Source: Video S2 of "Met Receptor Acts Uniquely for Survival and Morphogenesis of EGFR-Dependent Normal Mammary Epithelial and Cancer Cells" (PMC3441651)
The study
The authors use kinase inhibitors and growth factors to test what two receptors, EGFR and Met, do in the growth, survival and 3D morphogenesis of mammary epithelial cells and mammary tumour cells.

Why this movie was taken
It follows NMuMG mouse mammary epithelial cells growing in a 3D collagen gel under four conditions, labelled in the frames: CTRL (top left), AG (top right), HGF (bottom left) and AG+HGF (bottom right). AG is AG1478, an EGFR inhibitor, at 250 nM; HGF, the ligand of Met, is at 10 ng/ml. All cells stably express EGFP (green), which makes the cells visible and does not report signalling. Cells grew in collagen for 2 days (video caption) or 3 days (methods) before treatment. Filming lasted 48 h on an inverted microscope at 100x magnification. The methods give 30 min between images, but the number of frames does not fit this exactly, so the time per frame is uncertain. No clock or scale bar is visible in the supplied frames.

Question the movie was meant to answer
How do the shape, growth and survival of the cells in collagen compare over time with the EGFR inhibitor, HGF, both or neither?

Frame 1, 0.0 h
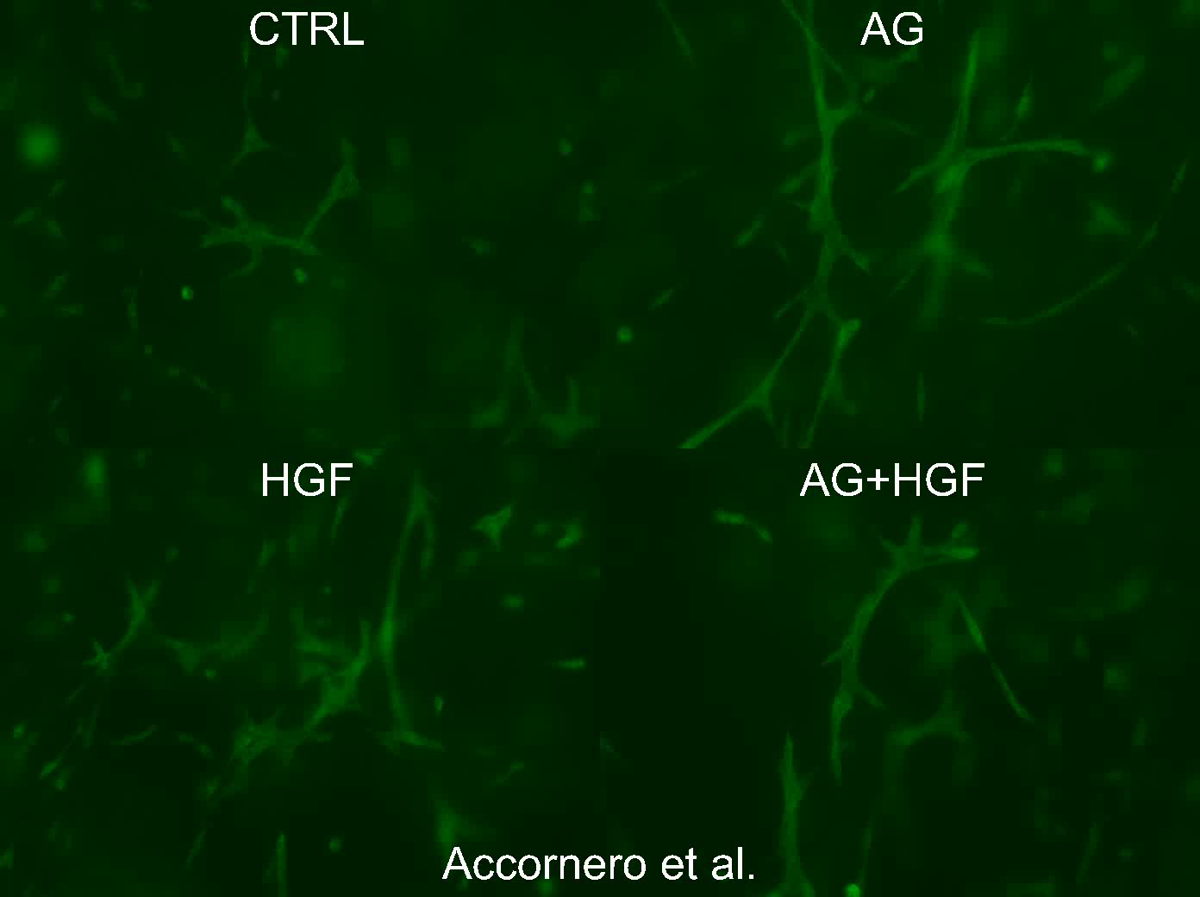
NMuMG cells are mammary epithelial cells, and here they are building multicellular structures inside a collagen gel that stands in for the stroma around a mammary duct. In other work, such cells pull on collagen fibres through integrins, stay joined through E-cadherin and extend cords that branch by invasion and division. Two receptor tyrosine kinases feed this programme: EGFR, driven by ligands from serum or from the cells themselves, and Met, driven by HGF, which stromal and myoepithelial cells supply in the gland [PMC4498445]. Both signal through the ERK and PI3K-Akt pathways to support growth, motility and survival. AG1478 blocks the EGFR kinase, so the four conditions ask what each receptor contributes and whether active Met can substitute for EGFR or needs it.

The cells have already left the single-cell stage in all four gels: slender, branched cords with pointed tips, probably several cells long, lie among isolated spindle-shaped cells. A few rounded cells could be unspread, dividing or dying. The AG field holds the longest single cord, but the HGF cells start just as dense: EGFP-lit cells cover about 10% of both fields, 7% with AG+HGF and only 4% in the control. This probably reflects growth before treatment and the choice of field. Each culture must therefore be compared with its own start. EGFP shows cell shape only, and widefield blur hides any lumens.

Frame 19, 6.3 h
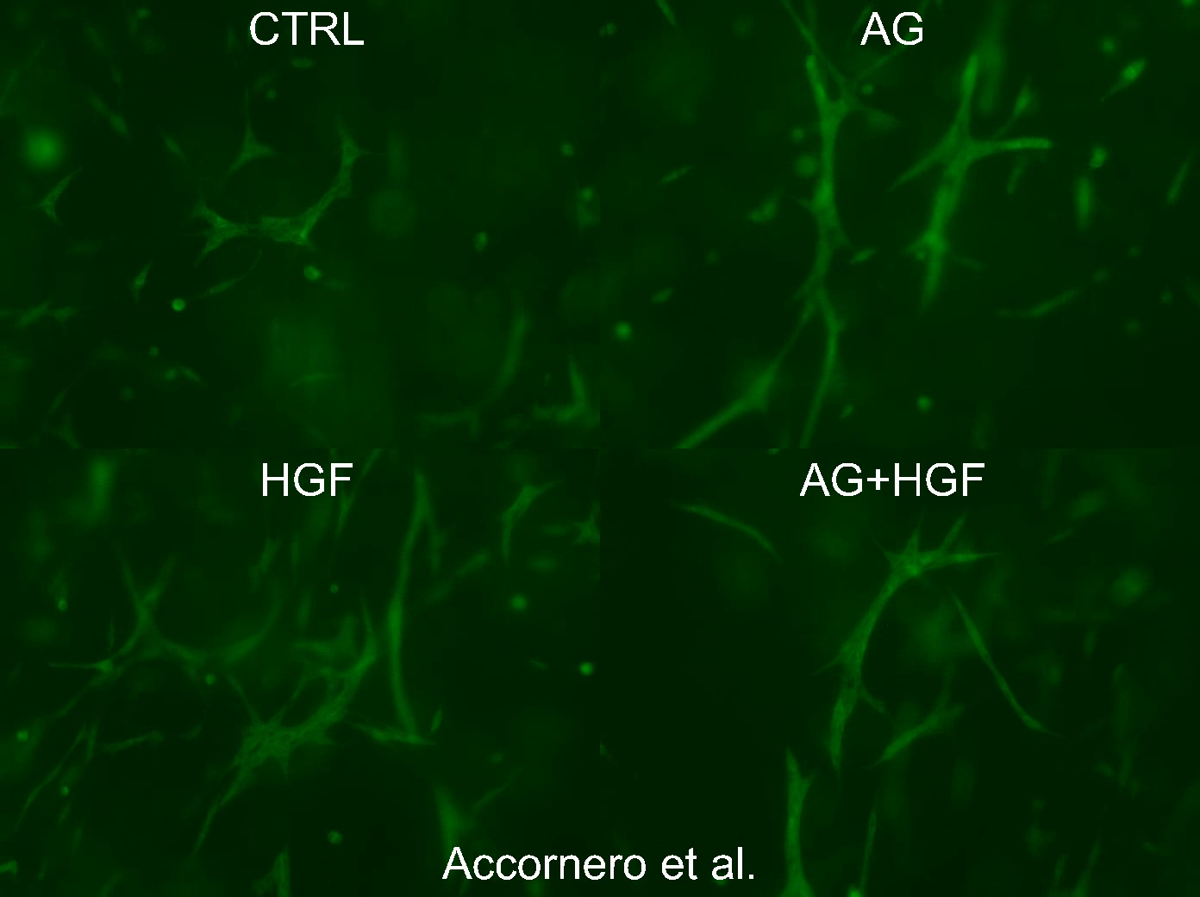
EGFR inhibition is making the cells withdraw their protrusions, and HGF appears to prevent this. Under AG alone, the cord trunks persist but their fine side branches shorten or disappear, mostly after about 3 h. One long branch pulls back to a blunt end, the long, thin process beside the cords shortens, and a small spindle cell rounds up. Without EGFR kinase activity, ERK and PI3K-Rac signalling probably falls, so actin-driven protrusion no longer balances myosin contraction. The rounding could be loss of adhesion, early death or mitosis; no fragmentation is clear yet.

With HGF, cords push out thin, pointed processes. With AG+HGF, the spikes at the cord head sharpen and lengthen, and an isolated short cell stretches into a long spindle, so Met can probably drive protrusion with EGFR kinase blocked. Control cells reshape their cord without comparable loss of branches, though several rounded cells are present there too. These are shape changes so far; growth and survival remain unresolved.

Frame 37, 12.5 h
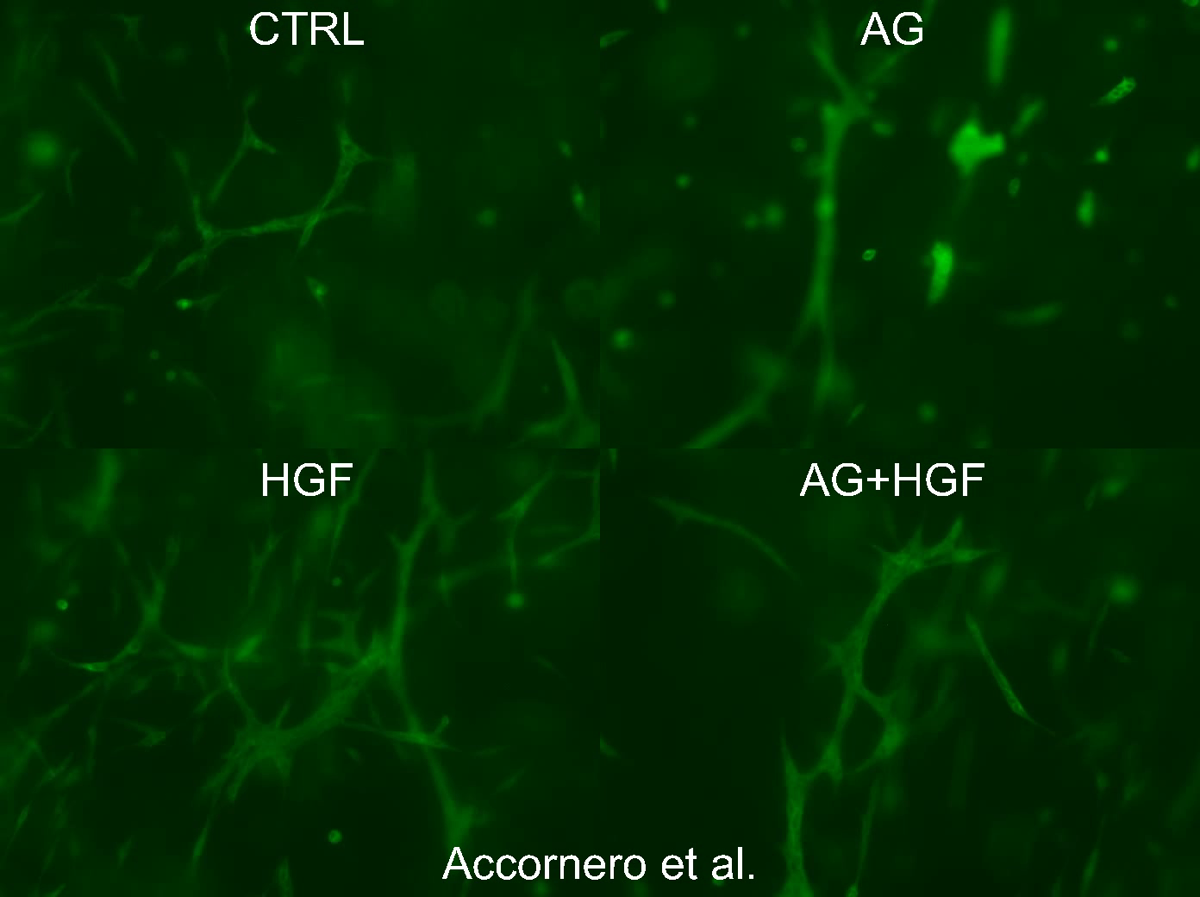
EGFR inhibition is now breaking multicellular cords apart. Under AG, the smaller branched cord thins and parts in its middle by about 7 h. Its two pieces then shorten for hours and end as a stubby clump and a short rod, with a faint strand between them. This slow shortening suggests active actomyosin contraction with weakened protrusion and matrix grip, rather than a single elastic recoil. The pieces brighten probably because EGFP-filled cells pack into a thicker mass: the total length of AG cords and cells has fallen by about half, yet their summed EGFP signal has risen by about 60%, so cells are gathering themselves in rather than disappearing. The larger cord keeps its trunk, while one lower limb fades into blur, so retraction there cannot be told from defocus. Early death could contribute, but clear fragmentation is still absent.

With AG+HGF, the main cord links to a neighbouring spindle and to the cord below by about 9 h, and the spindle's far tip reaches the trunk by about 12 h, closing a loop. This strengthens the case that Met can sustain protrusion, and probably cell-cell joining, without EGFR kinase. HGF cords also link into a wider network. Control cells extend and connect too, and some compact cells appear to spread, so rounding there need not mean death.

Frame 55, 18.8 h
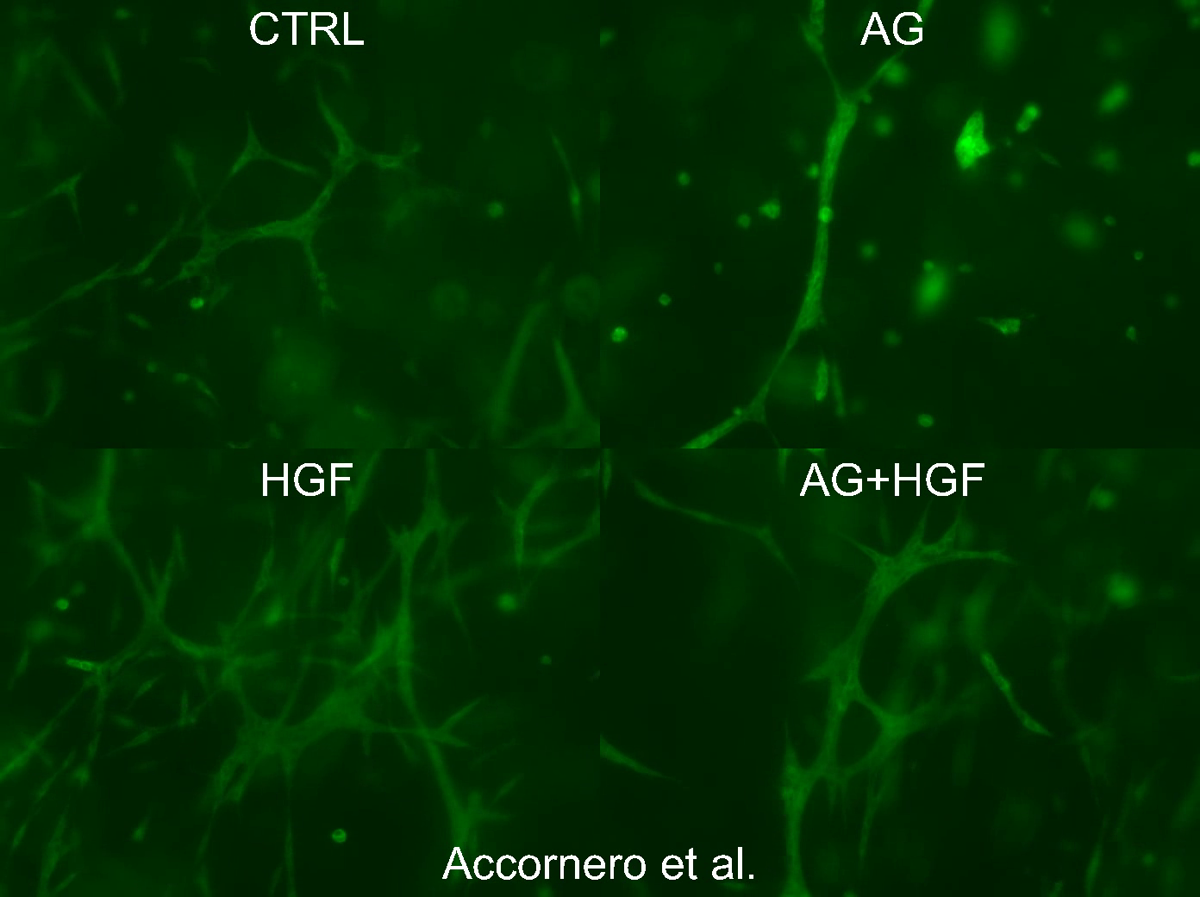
Cells at the edges of the AG cultures are still losing their grip, while the main cord holds together. Beside the cord's lower fork, a slender cell joined to it by a thin strand lets go at its far end within one frame interval (about 20 min) near 18 h, then shortens into a separate rod by 18.8 h. So sudden a release suggests that a last adhesion failed under tension. A nearby spindle contracts into an irregular, lumpy body, and the clump looks lobed and grainy. This fits contractility outlasting protrusion and adhesion. Blebbing at the start of apoptosis is possible, but death is not established. One small rounded cell beside the cord splits by 13.6 h into two equal, touching bodies, probably a division, so not every rounded AG cell is dying. The trunk cells' shared junctions and matrix contacts may protect them.

Control cells gain a new downward branch when a compact single cell below the cord stretches from about 17 h and meets a fine process from the cord near 17.5 h, so branching there includes recruitment of a neighbour. Another branch lengthens sideways, so basal signalling sustains branching. HGF cells knit a denser network. With AG+HGF, the cord head's leading spike lengthens and the loop's junction broadens, showing that Met's rescue persists. A nearby spindle shortens even there, so individual cells vary.

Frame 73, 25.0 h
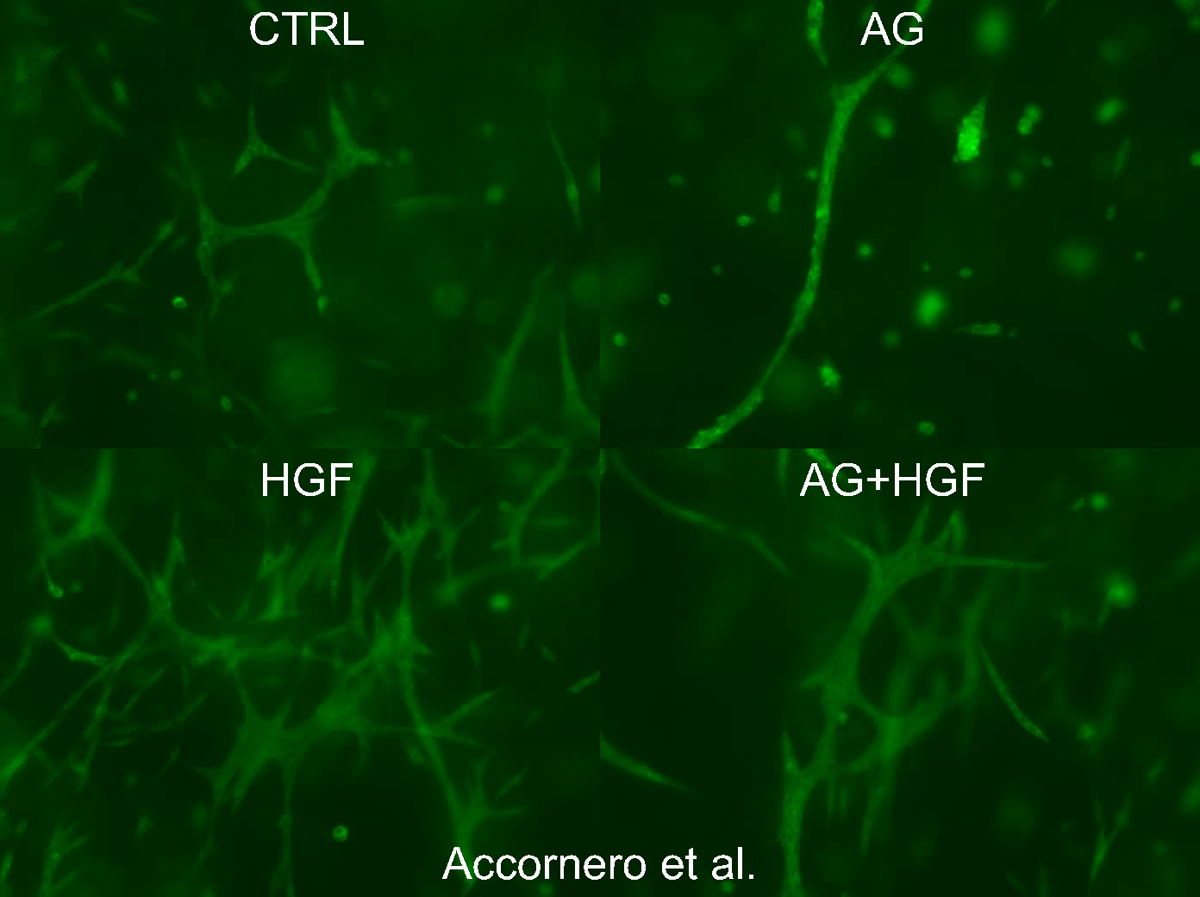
Prolonged EGFR inhibition is now changing the surviving trunk itself, so the protection I proposed for the cord is only partial. Under AG, its middle becomes uneven from about 21 h, and by 25 h lumps run along much of its length while the pointed web at its lower fork is no longer visible. The cells probably lose protrusions and round up against one another, held by remaining junctions; early apoptotic blebbing is possible. A focus change may exaggerate the final roughness. The detached rod beside the fork collapses into a compact body. The lumpy spindle narrows because a piece separates from its blunt end near 22 h and then fades, which looks more like shedding of cell material than recovery. The clump left by the smaller cord, by contrast, seems to draw out a thin tapering process, so some protrusive activity may remain.

With AG+HGF, the cord head's sideways spike keeps extending, and its neighbouring spindle stays stretched, supporting Met-driven protrusion without EGFR kinase. Blurred struts beside the loop, already faintly present at 18.8 h, grow clearer and join one another gradually, so they probably combine deeper cells coming into view with real linking. HGF cells maintain their network. Control cells remodel: a sideways branch shortens, and the cell at the tip of the downward branch pulls into a compact body.

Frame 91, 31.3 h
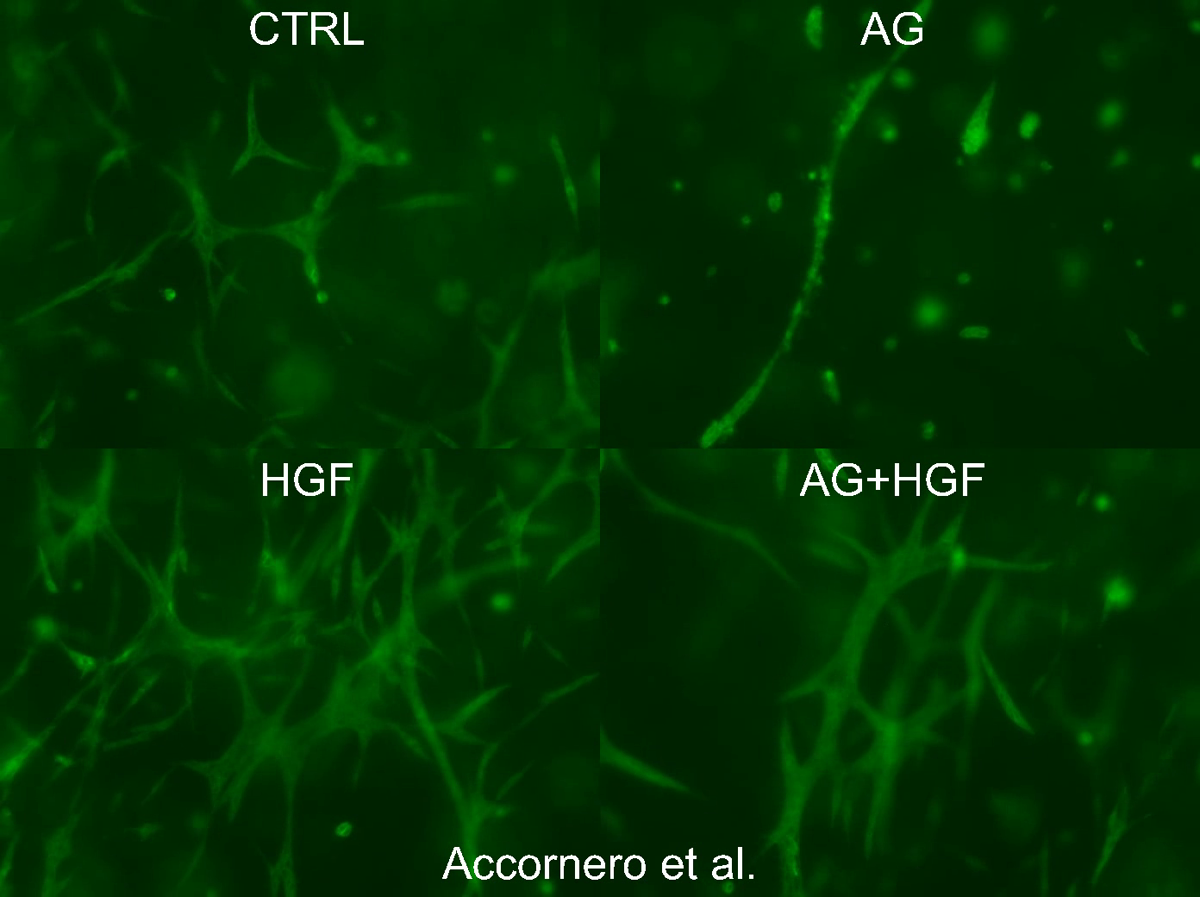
Prolonged EGFR inhibition is now dismantling the surviving trunk, and death has become a stronger explanation than rounding alone. Under AG, the trunk thins progressively and its surface turns grainy. From about 28 h, small round bodies sit along its upper half, and by 31 h its lower half has narrowed to a weak, beaded strand. Its upper fork loses its web, and its lower end draws back into view, so cells are probably losing both junctions and matrix grip under contraction. The graininess and small bodies fit apoptotic blebbing, perhaps from falling Akt and ERK survival signals, but no death marker confirms it. A detached spindle nearby also shortens to a stub.

AG+HGF cords keep their loop and spikes, extending the evidence for Met's rescue to cord integrity. One bright, rounded cell appears at the cord head near 29–30 h; it could be dividing or dying. HGF cells maintain their network, and control cords thin locally and reshape without similar breakdown.

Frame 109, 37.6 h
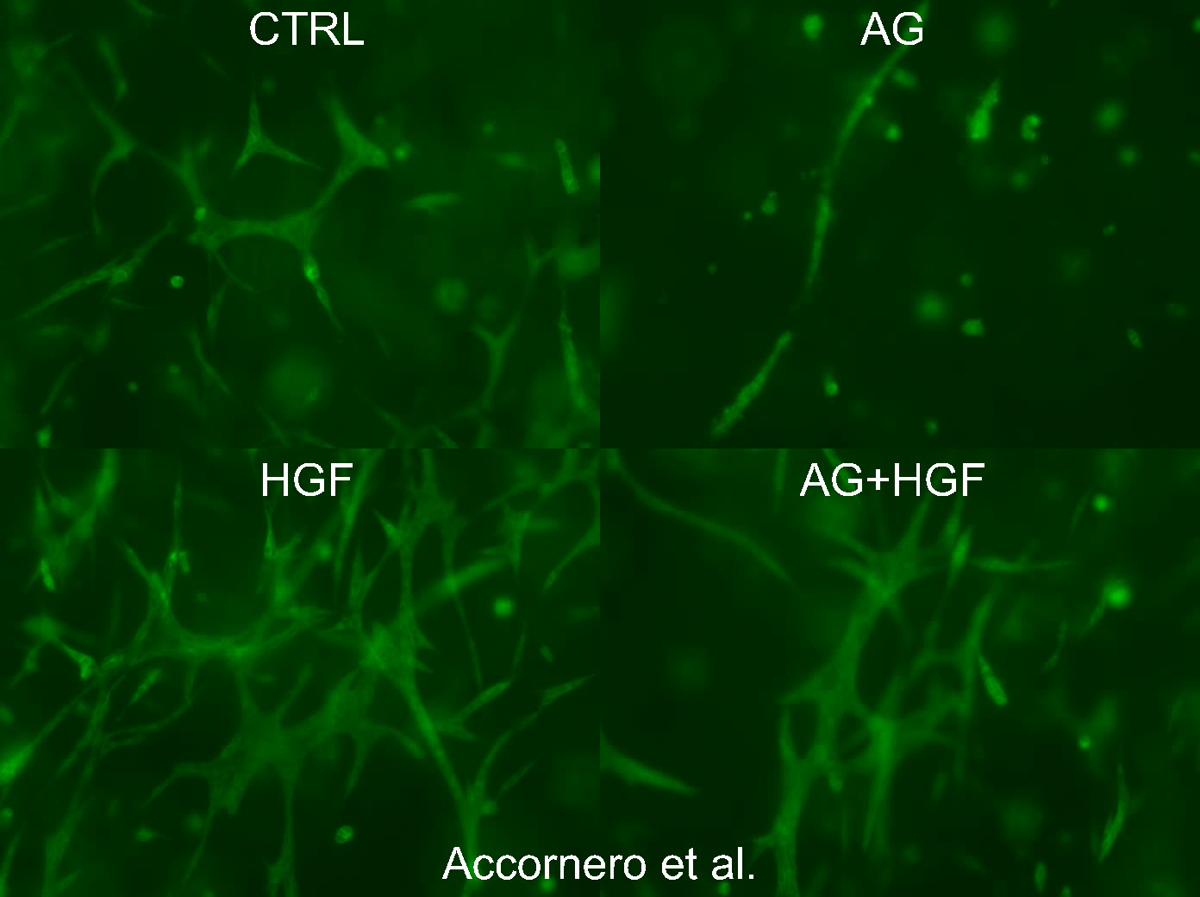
EGFR inhibition has now severed the last long cord at its weakest point, much as it broke the smaller cord earlier. Under AG, the beaded lower half thins to a faint strand by about 35–36 h, then parts; by 37.6 h a clear gap separates two tapering pieces, and the lower one has shortened from both ends. Contraction probably pulled apart a stretch already weakened by cell loss or failing junctions. Nearby compact cells now resolve into clusters of small bodies, and a stub rounds up, which strengthens the case for apoptosis, still without a death marker.

AG+HGF cords keep their loop, but the head's broad bridge to its sideways spike narrows, and a neighbouring spindle shortens, so Met's rescue is not static or uniform. The rounded cell at the head gives way to a short spindle, favouring respreading or division over death. HGF cells remain networked, but strands crossing between their central cords withdraw and the broad sheet joining two hubs thins, leaving larger open spaces, so the network is being remodelled rather than only filled in. Control cells thicken their cord's bridge, and the compact cell at the tip of the downward branch sends out a process and respreads into a tapered tip, although spindles at the edge turn grainy.

